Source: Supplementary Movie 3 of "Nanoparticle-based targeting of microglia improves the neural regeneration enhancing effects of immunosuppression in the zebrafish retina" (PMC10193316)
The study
The authors kill rod photoreceptors in living zebrafish larvae and test how the immunosuppressant dexamethasone, free or bound to dendrimer nanoparticles, affects microglia and retinal regeneration. Rods express a YFP-nitroreductase fusion; nitroreductase turns the prodrug metronidazole (Mtz) into a toxic product inside those cells.

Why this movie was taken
It is the Mtz-only condition (rod ablation, no dexamethasone) of a four-condition set. Larvae got Mtz for 24 h from 5 days post-fertilisation (dpf); the text says imaging began at 6.5 dpf, the figure legend says 5 or 6 dpf. Yellow: YFP-nitroreductase rods. Cyan (false colour): membrane-targeted tdTomato in microglia/macrophages (mfap4.1 line). Adaptive optics lattice light-sheet microscopy of an anaesthetised larva, one two-colour panel. The inner nuclear layer is to the right of the yellow rods. Volumes were taken every 30 to 180 s; the exact interval and duration of this movie are not given, and no clock or scale bar is seen in the two frames checked.

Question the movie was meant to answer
What are the shape, movement and position of microglia/macrophages relative to the rods after Mtz treatment?

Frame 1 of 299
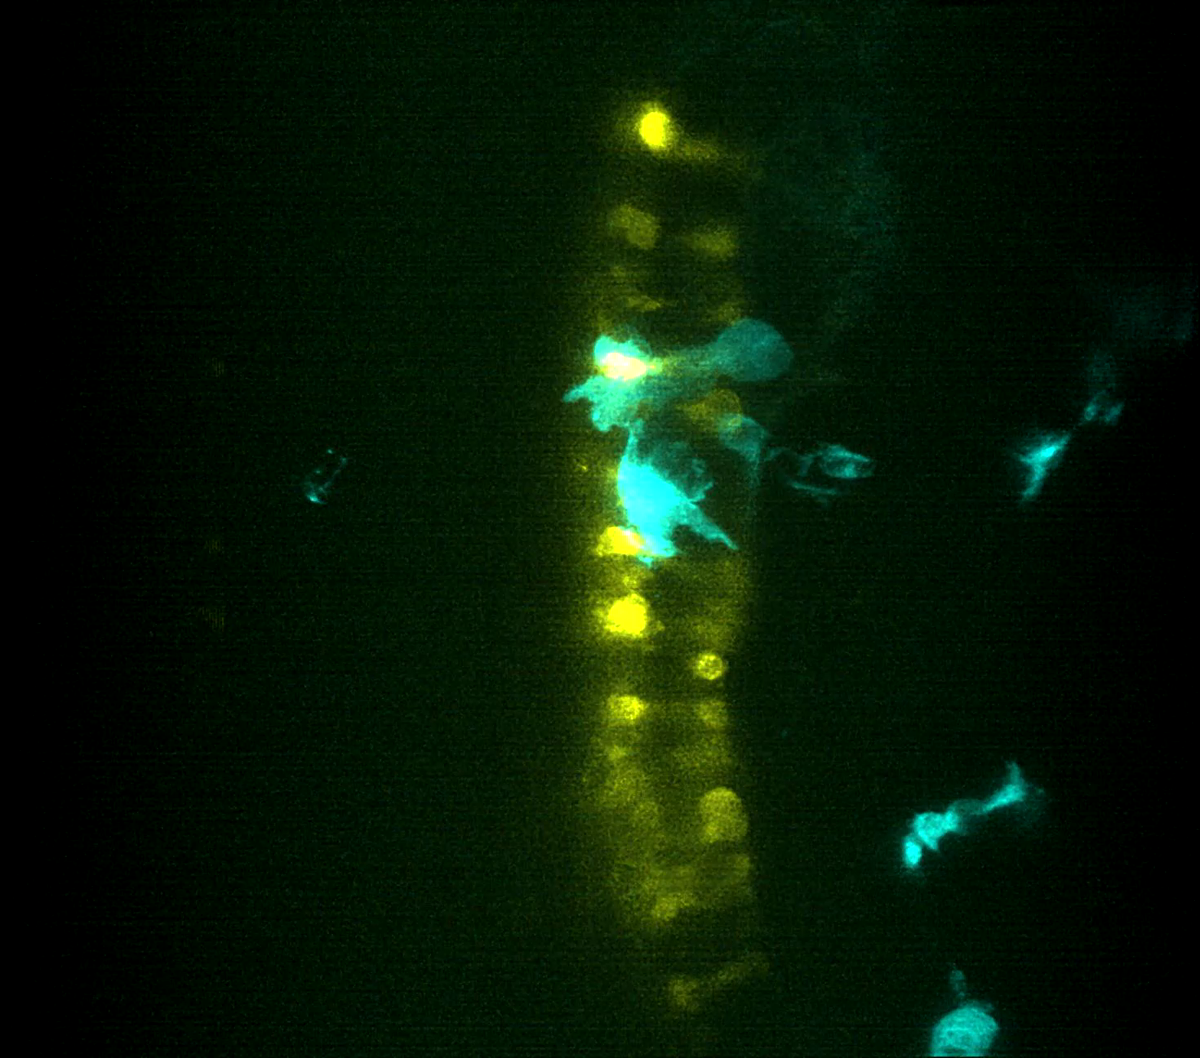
This is the outer retina of a living zebrafish larva, where rods capture light with outer segments facing the pigment epithelium and pass signals inward to the inner nuclear layer. Microglia normally survey the retina with fine processes and clear dying cells. Here, nitroreductase in the rods has converted Mtz into a toxin, so the movie probes how microglia and macrophages respond to rod death without dexamethasone.

The rod layer already looks damaged: YFP survives as a gapped row of intense clumps on the outer side, probably outer segment material, and dimmer somata on the inner side. One small, rounded soma with a bright rim could be a dying rod, although a single frame cannot prove it.

Two large mfap4.1-labelled cells have already entered the rod layer. They have thick bodies and broad, ragged protrusions, a form typical of activated phagocytes. The upper one spans the layer, and its outer end coincides with a bright YFP clump, suggesting engulfment, though overlap in depth could look the same. Nearby, thin looped membranes lie just inside the rods, perhaps outlining emptied phagosomes or a process. Deeper in the retina, other cells are elongated or rounded and do not touch rods, so the response appears local so far.

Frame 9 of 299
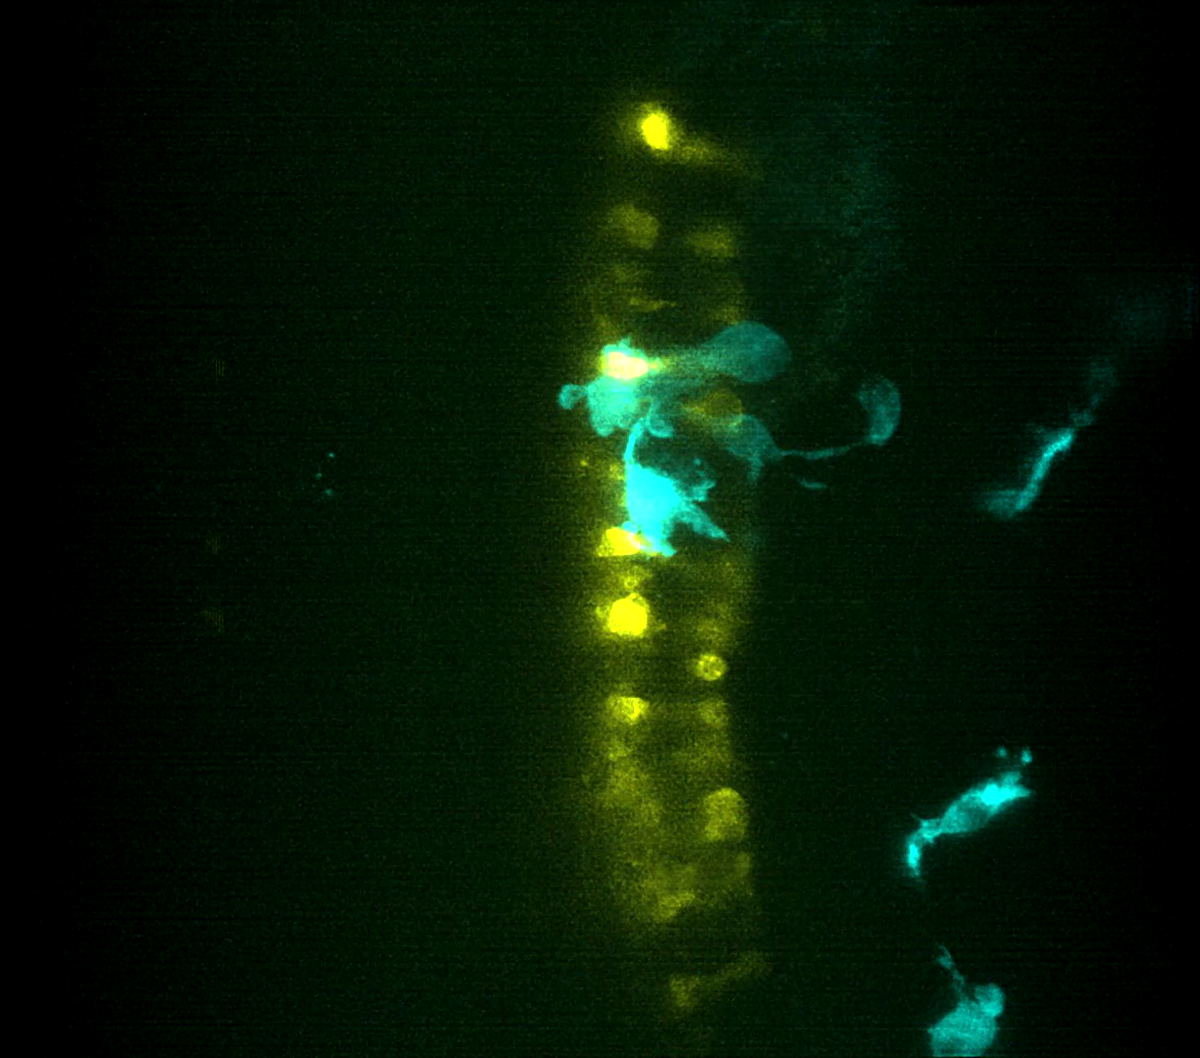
The microglia/macrophages are remodelling their surfaces much faster than the rods are being lost. All the visible change comes in one jump, probably a single volume step and so perhaps only a minute or few, because the images on either side of it are the same. Rapid actin turnover probably drives such shape changes.

In the rod layer, both phagocytes keep their bodies in place. The upper cell's ragged outer fringe becomes rounded lobes, and it stays on the same YFP clump, which has neither shrunk nor moved, so uptake remains unproven. The lower cell shortens its inner spike and thickens an arm toward its neighbour.

The looped membranes just inside the rods are replaced by a thin process with a broad, cupped end reaching into the inner retina. They were therefore more likely a probing tip than emptied phagosomes. Deeper cells also reshape: one stretches an end toward the rods, but none has arrived. The rim-bright rod soma is unchanged.

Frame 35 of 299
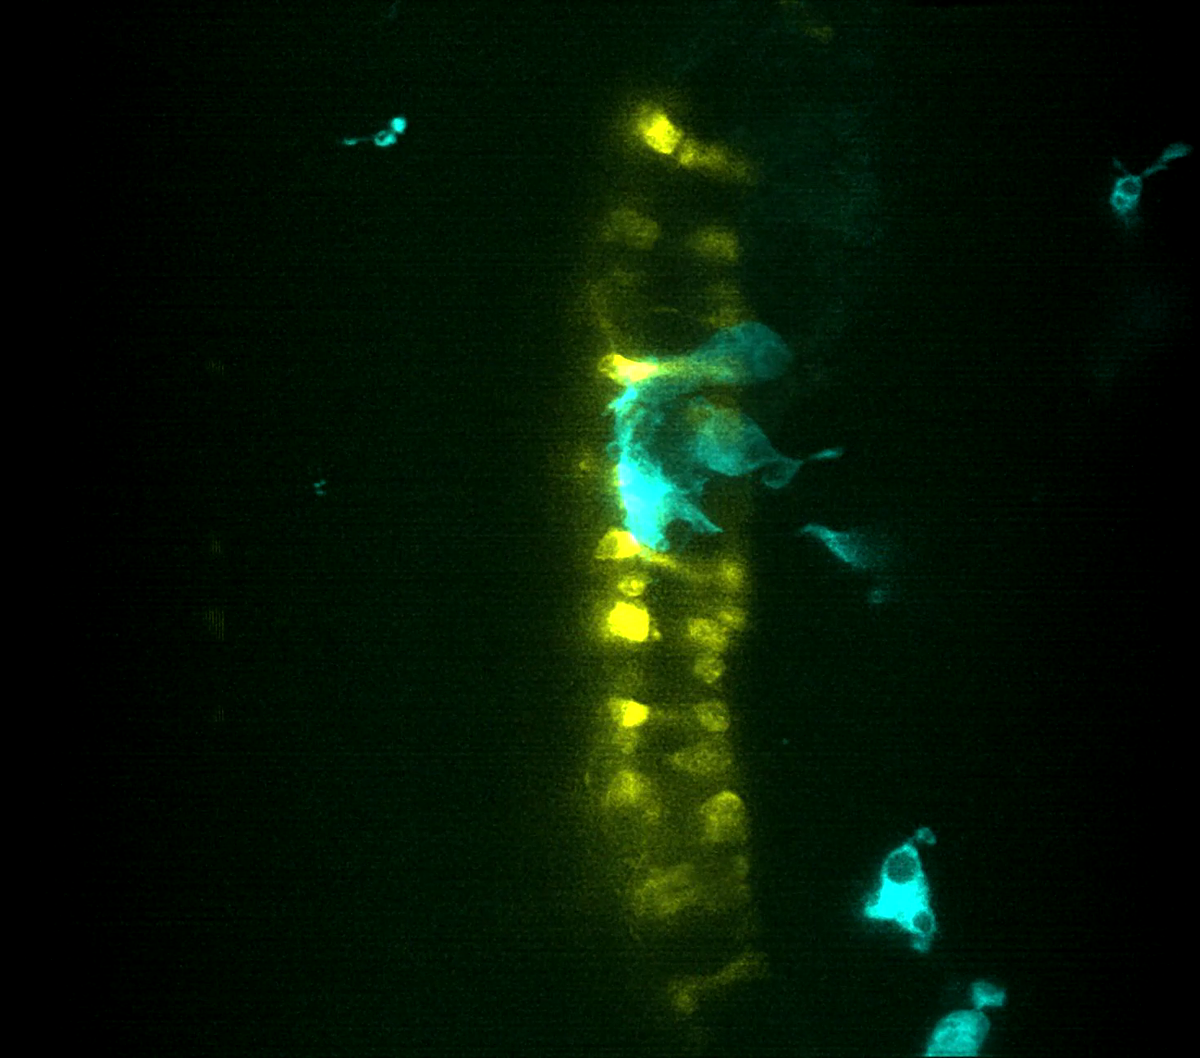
The phagocytes are probing and releasing rod material faster than they clear it. The upper cell loses most of the bright lobes around its outer YFP clump within one volume step, while its dimmer trunk still spans the rod layer. The clump stays in place and joins a stalk running inward. This weakens the earlier suggestion of engulfment: the cell had probably only gripped or overlain a rod. The lower cell meanwhile spreads a ragged sheet toward that clump.

The probing process lengthens, branches, briefly plants a foot between rod somata, then is mostly pulled back. A rounded, labelled body now overlaps a nearby rod soma, which could be early uptake or overlap in depth. Another labelled body appears beside the inner edge of the rods, then thins and separates from them.

Deeper, one elongated cell migrates slightly toward the rods and contracts into a compact form with two round, membrane-bounded spaces. These may be a nucleus and a phagosome; neither contains visible YFP. Among the rods, the rim-bright soma loses about half its contrast with no labelled cell touching it, while other somata and stalks become clearer, so a slow shift in optical section is likelier than clearance.

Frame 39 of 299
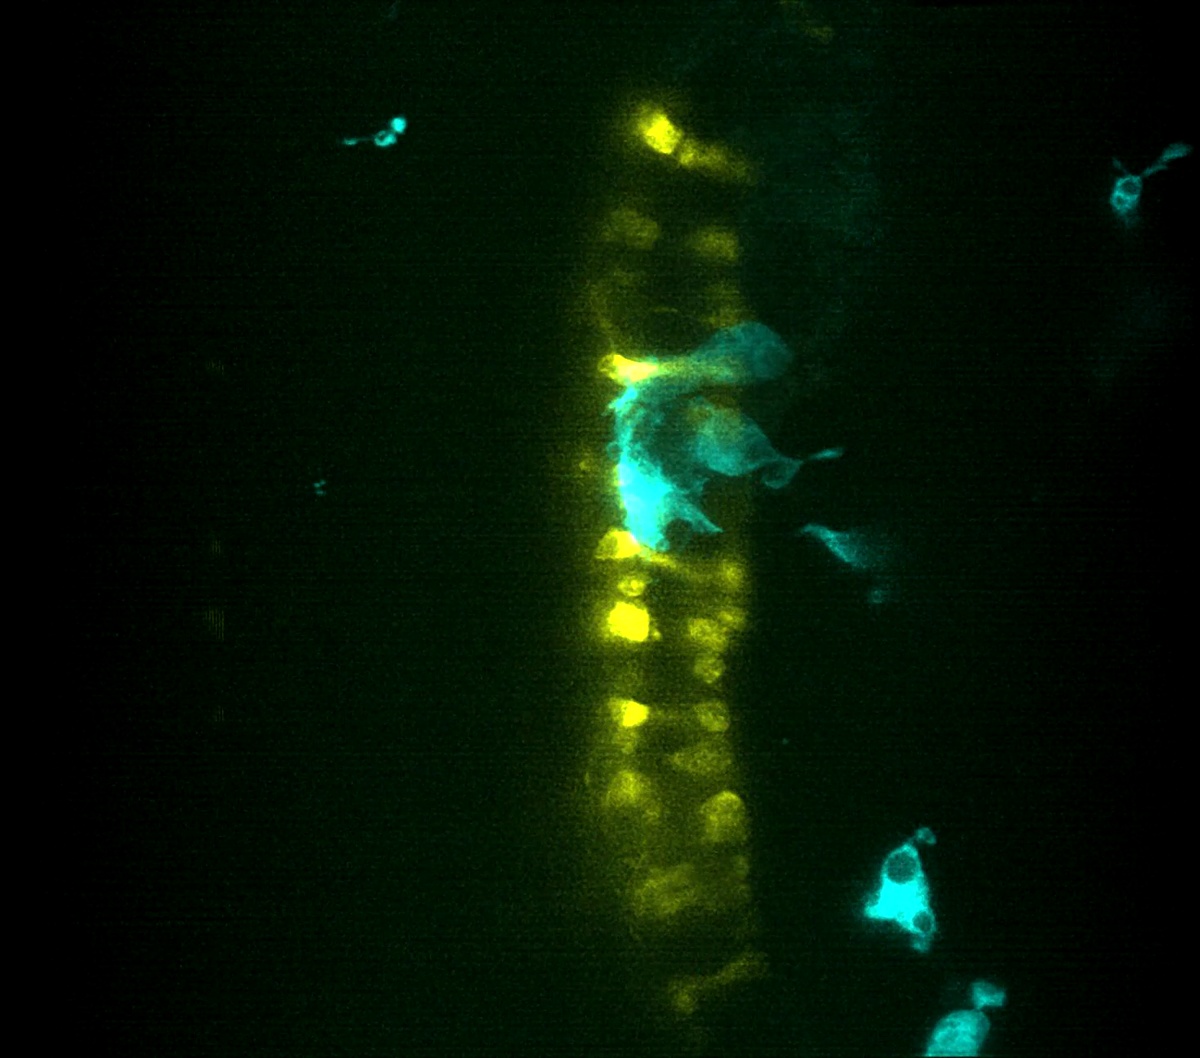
The phagocytes and rods show no visible change over this interval: the ragged sheet among the rods, the rounded body overlapping a rod soma, and the deeper cell with its two round spaces all keep the same outlines. As these cells reshaped strongly between earlier volumes, this is probably one volume held over several movie frames rather than a real pause in surface remodelling or migration. It therefore gives no evidence that the cells have settled into stable contact or begun digesting rod material, and whether the overlapped soma is being engulfed remains open.

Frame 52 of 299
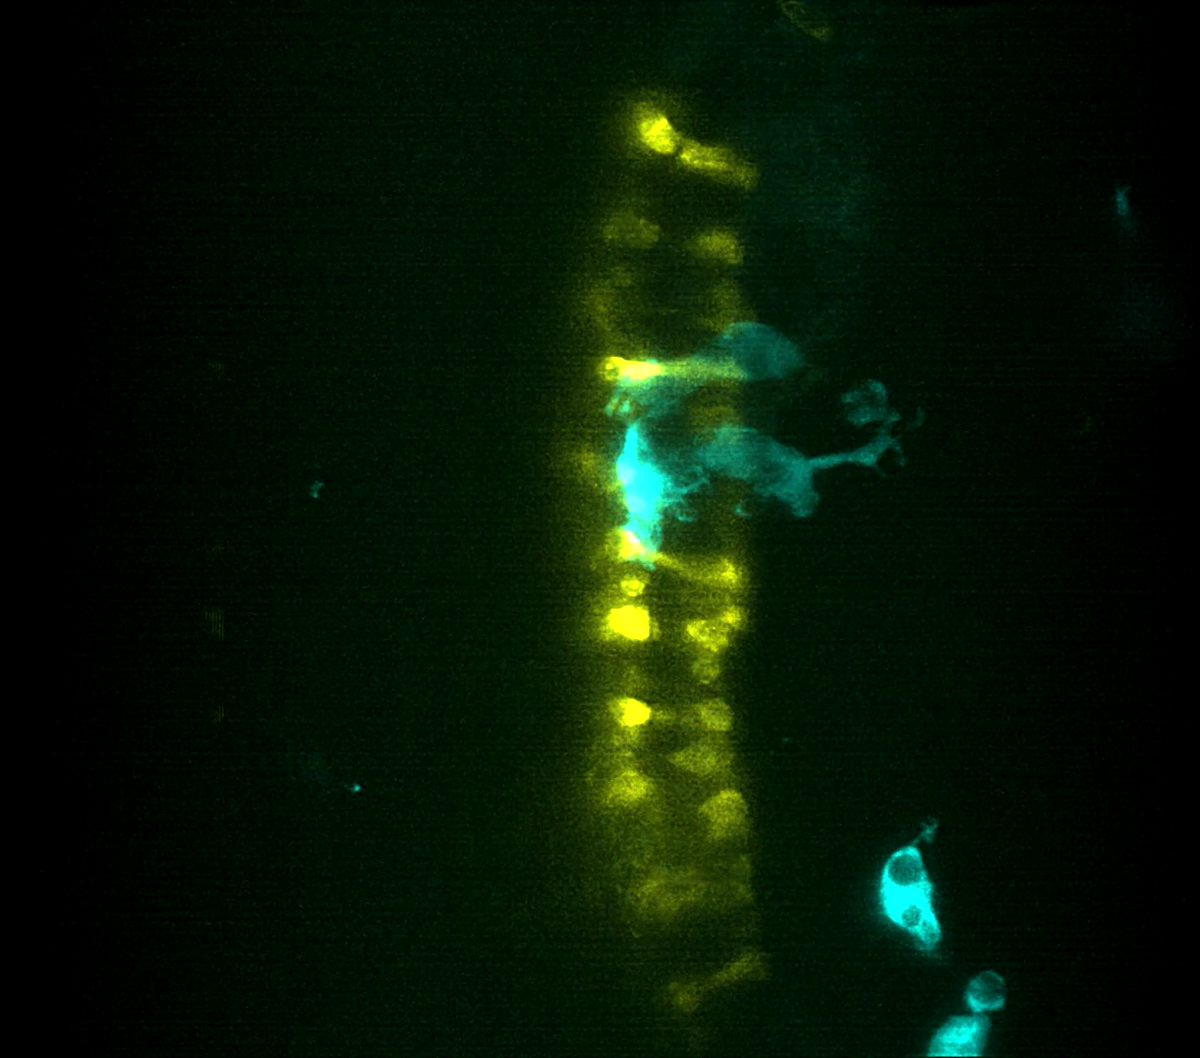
The phagocytes keep testing the rods and letting go, without visibly removing them. The ragged sheet first sends a thin tip past the outer end of the stalked rod, then draws back and narrows, leaving only small looped membranes beside it; the rod's YFP persists. The rounded body slides inward off the rod soma it overlapped, and dim YFP remains there. This argues against the suggested early uptake of that soma, although nibbling too small to see is possible.

The same body extends a process into the inner retina, which repeatedly reshapes its forked tip and ends with a cupped lobe. Actin-driven protrusion probably lets one cell search there while anchored among the rods.

Deeper, the macrophage with two round spaces smooths into a spindle and keeps both, while its neighbour's small lobe now shows a hollow, membrane-bound centre without visible YFP. The elongated cell just inside the rods leaves view, and another appears transiently on their outer side, so some phagocytes are migrating through.

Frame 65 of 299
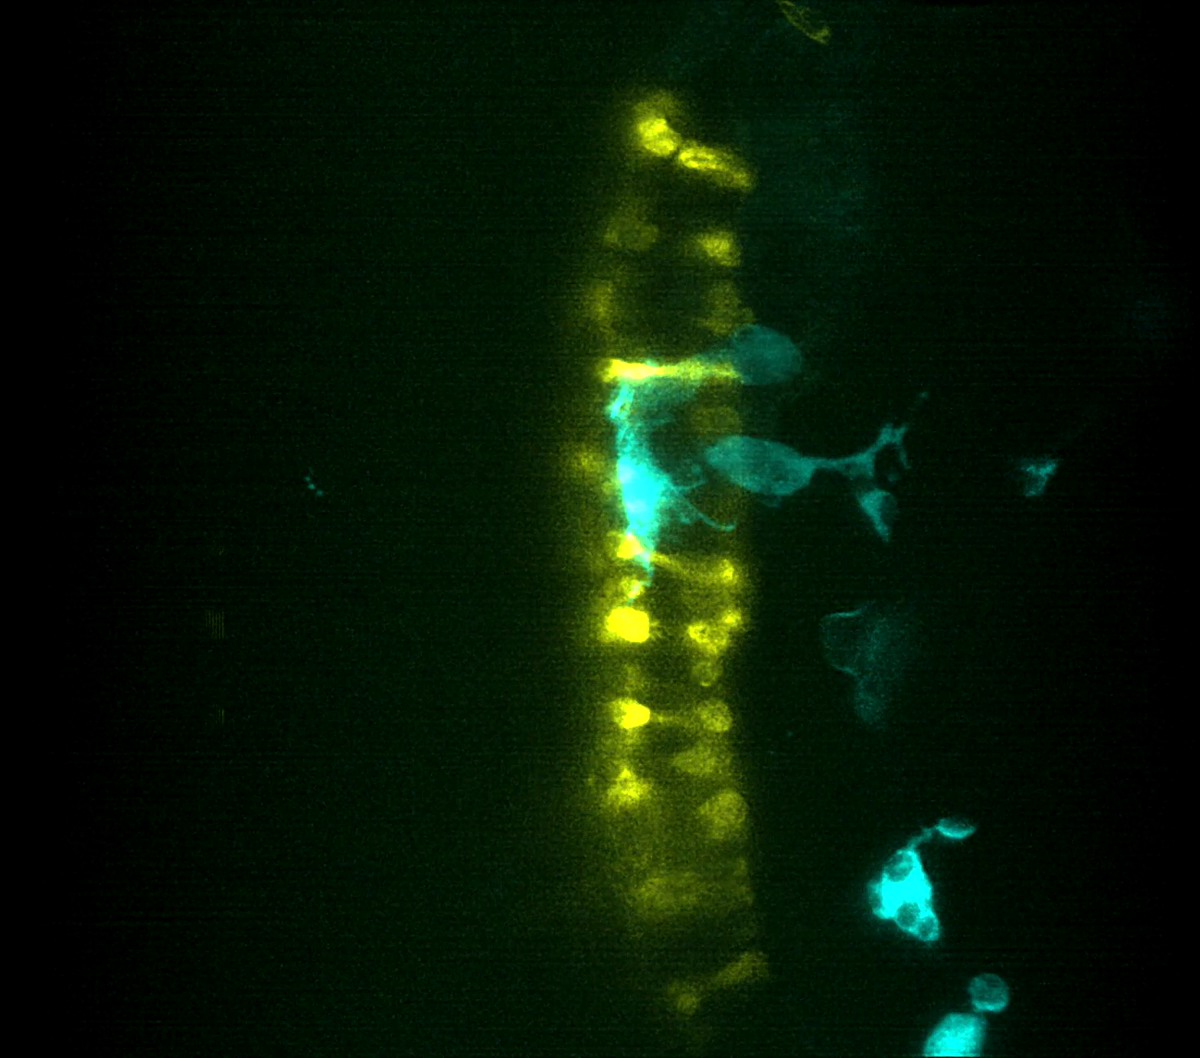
The phagocyte among the rods is returning to targets it had let go, so its earlier withdrawal was not a final rejection. It arches a fold toward the stalked rod, then rebuilds a dense sheet up to that rod's outer end. On its other side it briefly slides a tongue along a neighbouring rod's stalk, retracts it, and hooks a thin tip around a small YFP body. That body looks patchy under the tip but keeps its YFP brightness, so this is contact rather than visible nibbling. The larger YFP clumps persist.

The neighbouring cell tapers into a spindle while its inner process forms a ring-like end, then opens into separate branches, probably continuing its actin-driven search.

Deeper, a new macrophage profile appears compact, thins to a streak, then spreads as a faint, membrane-edged sheet, either migrating through the plane or flattening. The vacuolated cell extends a paddle-tipped process and now shows a third round space. Without YFP inside, these spaces still do not demonstrate rod uptake.

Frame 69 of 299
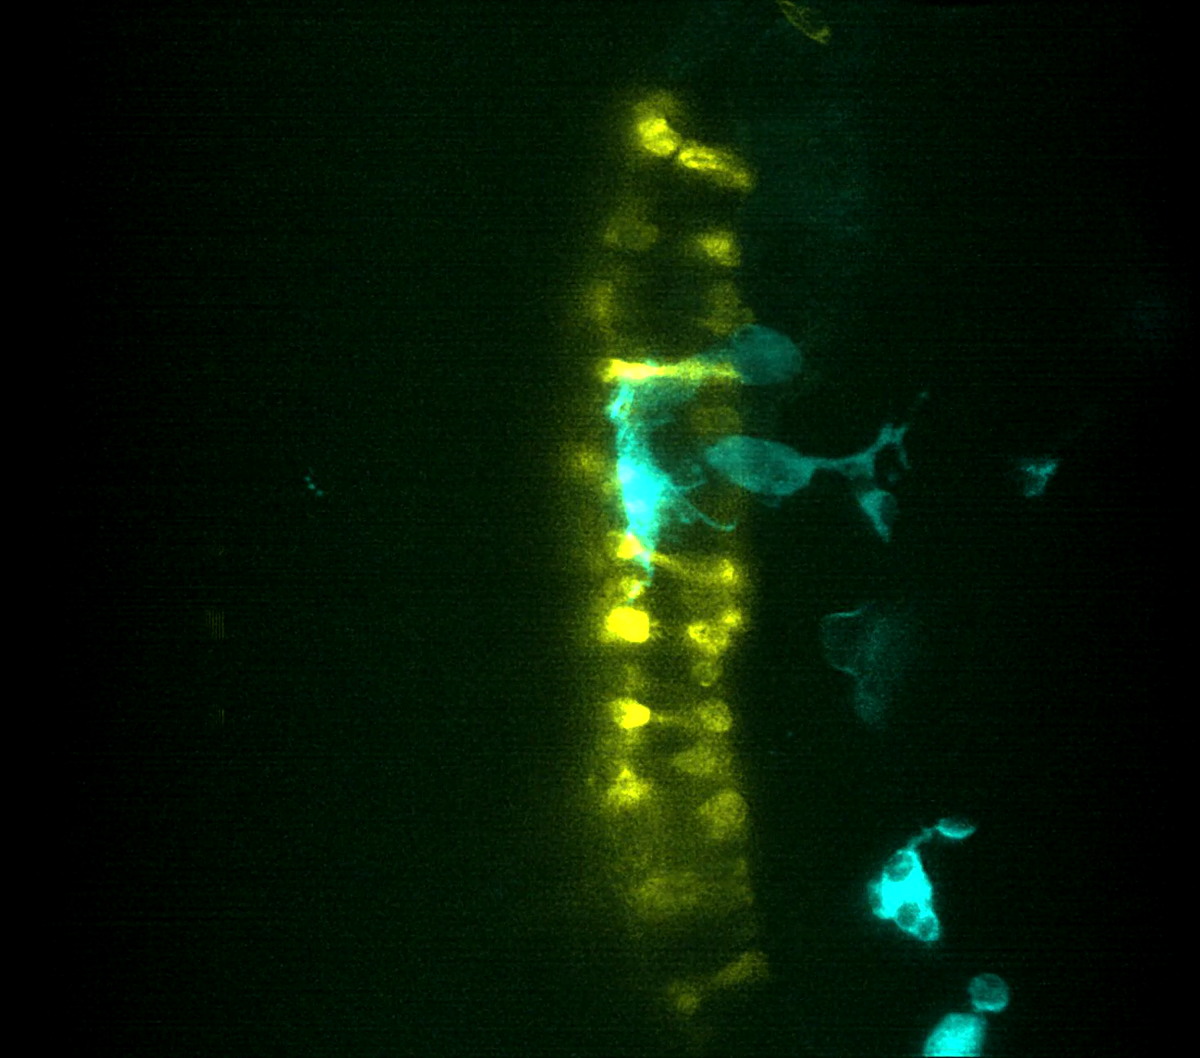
The phagocytes and rods show no visible change over this interval. The sheet still reaches the stalked rod's outer end, the thin tip still touches the small YFP body, and the neighbouring cell keeps its branched inner process. Deeper, the vacuolated macrophage keeps its paddle-tipped process and three round spaces, and the faint, membrane-edged cell has neither spread further nor left.

Even the finest processes, which were rebuilt between earlier volumes, keep their exact outlines, so this is most likely one volume held over several movie frames rather than a pause in actin-driven remodelling. The contact with the small YFP body therefore cannot be called stable. Whether the phagocyte is nibbling it or merely lies over it will depend on whether YFP is lost or moves with the tip in later volumes.

